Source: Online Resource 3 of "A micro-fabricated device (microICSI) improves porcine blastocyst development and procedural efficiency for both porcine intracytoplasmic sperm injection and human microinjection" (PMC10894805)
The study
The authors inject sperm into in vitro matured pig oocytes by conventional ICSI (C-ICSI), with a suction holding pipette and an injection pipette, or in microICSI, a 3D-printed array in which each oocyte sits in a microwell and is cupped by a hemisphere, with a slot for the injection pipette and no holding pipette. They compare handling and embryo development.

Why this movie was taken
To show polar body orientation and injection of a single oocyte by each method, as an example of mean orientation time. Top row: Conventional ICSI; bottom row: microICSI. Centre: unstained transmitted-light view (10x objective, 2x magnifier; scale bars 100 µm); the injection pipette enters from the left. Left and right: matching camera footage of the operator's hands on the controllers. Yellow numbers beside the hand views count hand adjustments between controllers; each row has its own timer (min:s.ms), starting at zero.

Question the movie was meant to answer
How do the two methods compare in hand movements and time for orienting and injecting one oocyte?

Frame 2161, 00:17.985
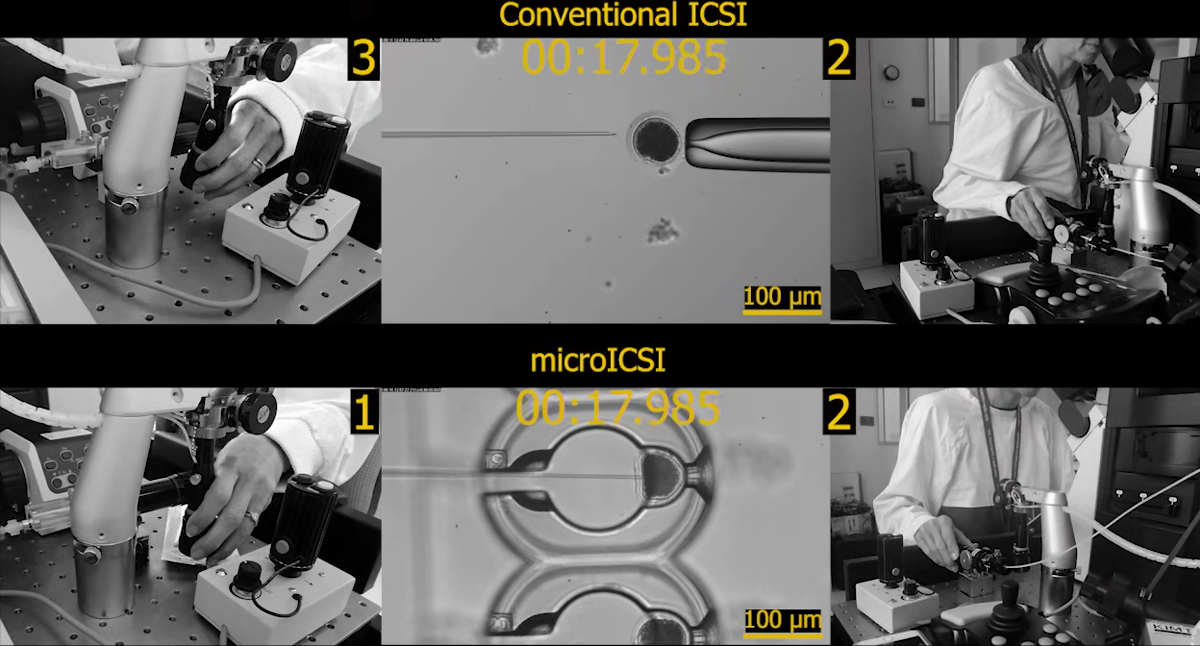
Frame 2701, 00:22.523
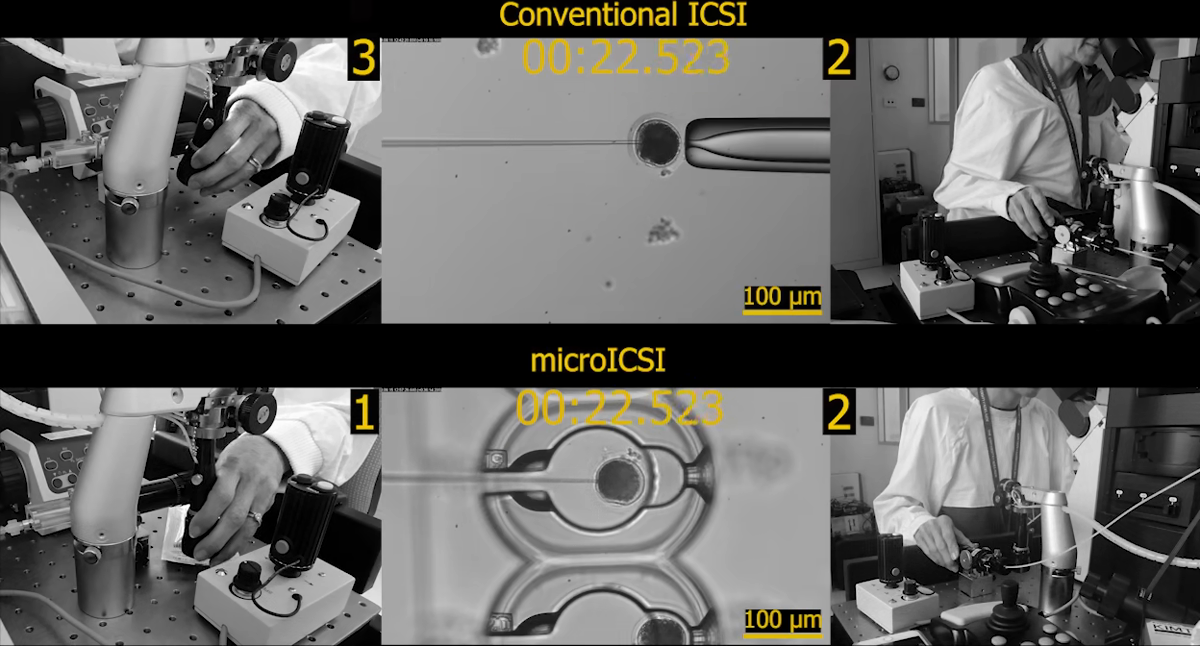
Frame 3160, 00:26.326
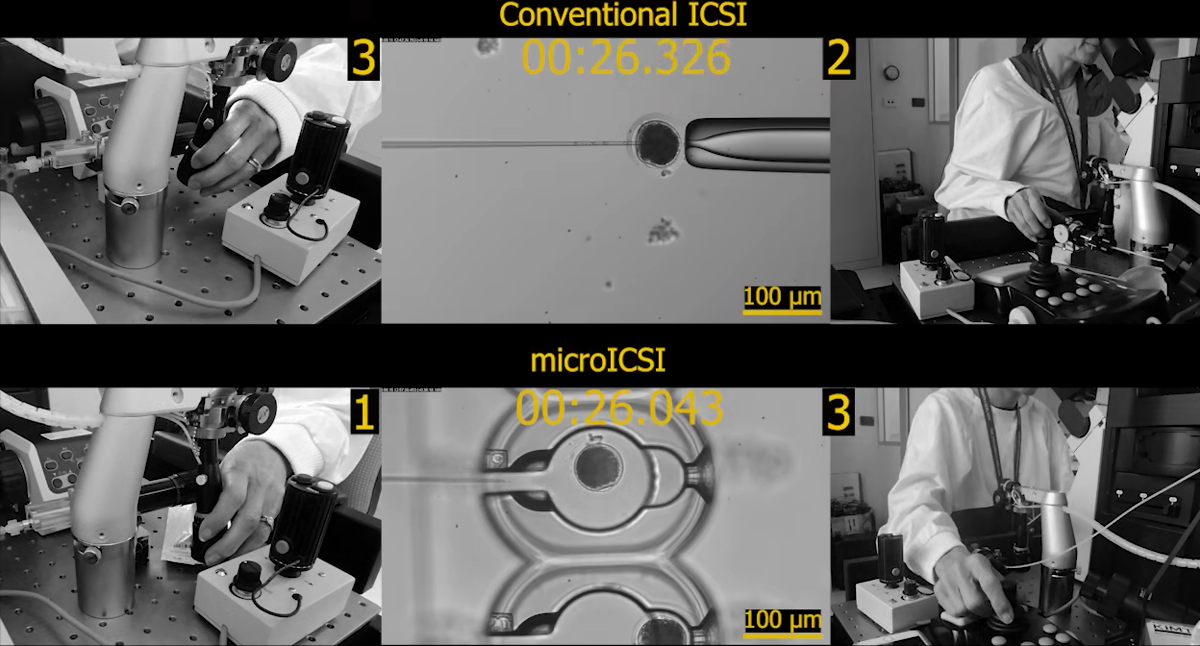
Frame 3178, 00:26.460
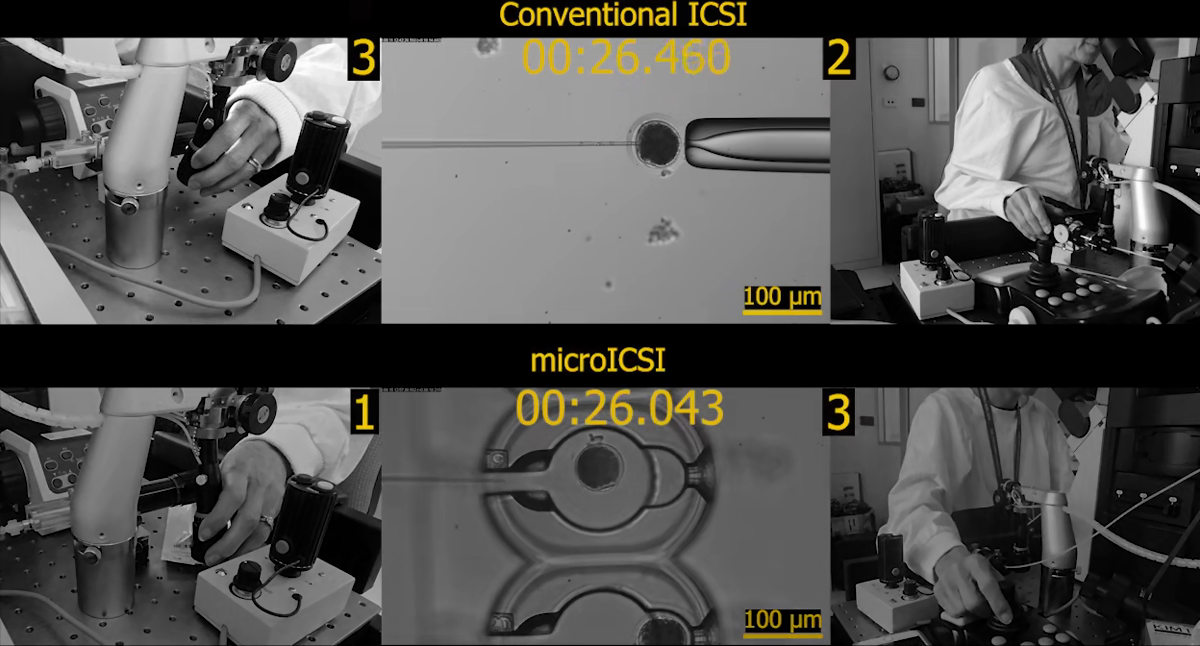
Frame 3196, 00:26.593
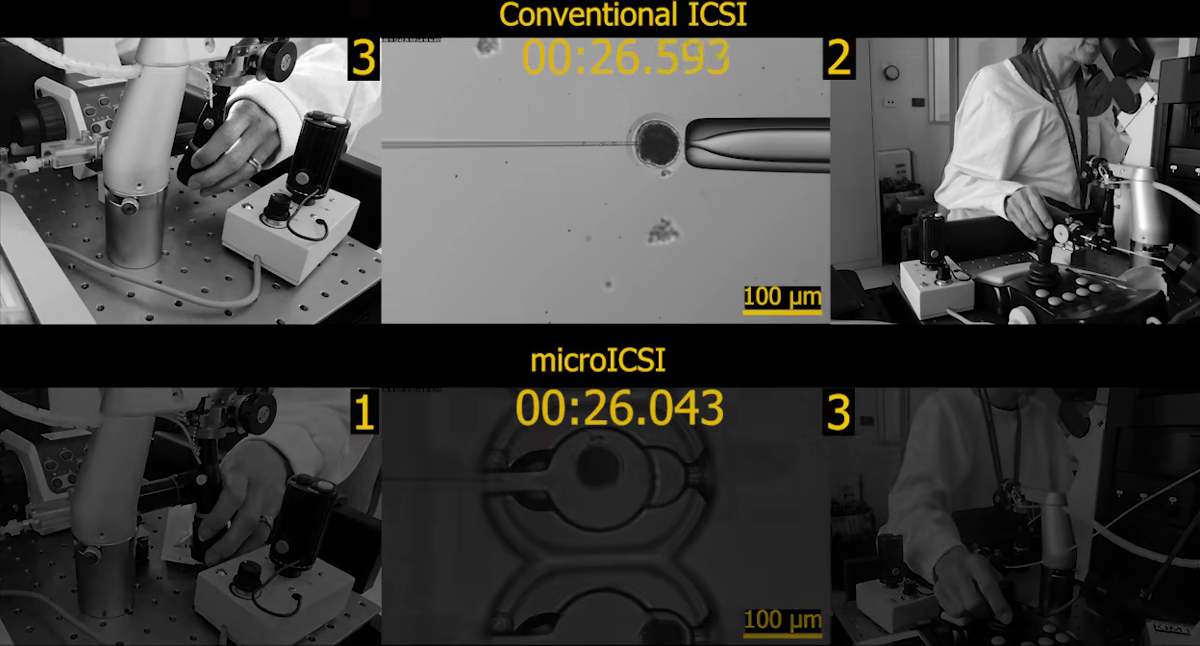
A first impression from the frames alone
Most of the time difference builds up after puncture, not during orientation. The microICSI oocyte recoils just after 18.0 s and the conventional oocyte at about 19.7-20 s, so orienting, supporting and piercing differ by only about 2 s. After puncture microICSI runs about 8 s to its stop at 26.043 and C-ICSI about 15 s to 35.042. So about 7 of the 9 s accumulate after the step that needs counterforce. The excess comes from slower droplet withdrawal and return, suction release, sweeping the cell aside and raising the holding pipette. Counts split differently: 3+2 against 1+2 at puncture, then +3 against +1. All counts start at 1, so the totals of 8 and 4 are 6 and 2 changes after the start. Inference: in this pair the hemisphere saves controller changes throughout, but the time saved is mainly operator pace and end-of-procedure work.

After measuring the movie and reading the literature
Most time saved comes after needle puncture
In three of three filmed pairs, more than half of the time saved by the microwell device came after the needle broke through the egg's coat, but which later step saved the time differed between pairs, and the paper already says that orienting the egg takes equally long with both methods.

When an injection needle pushes on an egg, the egg dents and then springs back as its coat gives way. The first reader used that recoil to split the procedure and found that most of the microICSI advantage comes afterwards.

The pixels agree. The microICSI egg recoils at about 18.05 s and the conventional egg at about 19.85 s. The timers stop at 26.043 and 35.042 s, so 7.2 of the 9.0 s gap lies after recoil. The controller counts are also as stated: 3+2 v 1+2 at recoil, then +3 v +1 (a check for C-ICSI; microICSI by eye). The recoil is a fair marker of zona puncture: in both human eggs of Online Resource 4 the coat relaxes as the needle slides deep inside.

The pattern holds in 3 of 3 pairs: 80, 67 and 59% of the gap follows recoil, with +3 v +1 controller changes each time.

The cause is untested, and one measurement goes against any single explanation. I divided the time after recoil at needle exit. In this pair the larger part, 4.8 s, is the needle staying longer inside the conventional egg, which may be operator pace; the other two pairs show only about 1 and 0.5 s. The release phase, from needle exit to timer stop, is longer for conventional ICSI in all three (4.0, 8.7, 11.3 v 1.6, 2.5, 2.2 s), but is the largest phase in only two. I infer that releasing suction, sweeping the egg aside and raising the holding pipette impose part of it. The gap before recoil also grows to 3.5 and 6.7 s in the other pairs. Working the other way, the unheld egg follows the needle and is stripped at the slot.

Two limits matter. The microICSI timer runs through a cut in all three movies, so the gap before recoil is partly editorial. And these are three chosen examples of 27-37 s, against a conventional mean of about 46 s, so most oocytes could split differently.

The paper largely contains the headline. It says orientation time is equal, that microICSI is 11 s faster including orientation, and that losing the holding pipette cuts hand adjustments. Different stop points are stated in Methods. It does not split time at puncture. A related earlier device also claims a shorter procedure without a holding pipette. The finding is real but modest: a finer breakdown, in three examples, of a known benefit.

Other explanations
1. Operator pace alone. FOR: needle dwell is the largest part in this pair (4.8 of 9.0 s); C-ICSI release itself varies 4-11 s. AGAINST: near-equal dwell in OR2 and OR4 (about 9.8 v 8.7 and 9.6 v 9.1 s), and controller counts that do not vary. About 25%.
2. Editing and end-point choice. FOR: the microICSI timer crosses a cut in 3 of 3 movies; Methods use different stop points. AGAINST: with the Methods stop points (needle out 24.4; oocyte released about 33.85) main still shows a 9.4 s gap, about 7.6 s of it after recoil. This check was made only for main. About 20% as main cause.
3. Across all oocytes the saving lies mainly before puncture (lowering the pipette, refocusing, applying suction). FOR: 3.5 and 6.7 s before recoil in OR2 and OR4; C-ICSI makes 3-5 controller changes before recoil against 1; mean C-ICSI is about 46 s but these clips are 27-37 s, so 9 s or more of typical work is not shown. AGAINST: the smaller part in 3 of 3 pairs. Not excluded, about 40%.
4. The slot works the other way: the unheld cell follows the needle out and is stripped at the slot, roughly 2.4-3.4 s in 3 of 3 microICSI clips. C-ICSI withdrawal was not timed on the same start mark, so the net cost is not measured.

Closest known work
Nearest, opened: PMC10894805 (source paper). Same comparison over hundreds of oocytes; reports equal orientation time, 11 s saved including orientation, and fewer hand adjustments from losing the holding pipette. It has no split at zona puncture.

PMC9365896 (opened as passages): Pod and Garage device for mouse oocyte microinjection. Times separate parameters (pipette set-up, holding, then injecting) and claims a shorter procedure without a holding pipette. Differs in species and device; the passages read show no division at puncture and no release phase.

PMC12295494 and PMC13554095 (not opened, search openings only): pre-catching sperm ICSI, and eye tracking of ICSI operators; neither opening describes a device phase split.

What is left as new: only the division at recoil and at needle exit in three example pairs.

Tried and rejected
My first title, that holding-pipette release costs most time, was dropped: release is the largest phase in only 2 of 3 pairs and gives 2.4 of 9.0 s in the main movie. A general needle-dwell saving was also dropped: 4.8 s in main but about 1 and 0.5 s in the others. Kymographs on fixed rows located recoil in main, but in the other movies the rows missed the cell, so those landmarks were read from crops. Automatic counter reading found C-ICSI changes but missed nearly all microICSI ones, including visible changes, so microICSI counts were read by eye. A crop meant to show the timer fault missed the digits; the fault rests on a check. Whole-frame differencing did not separate the dissolve from stage motion; it was found by eye. Three searches found no comparison split at zona puncture; the search was shallow.

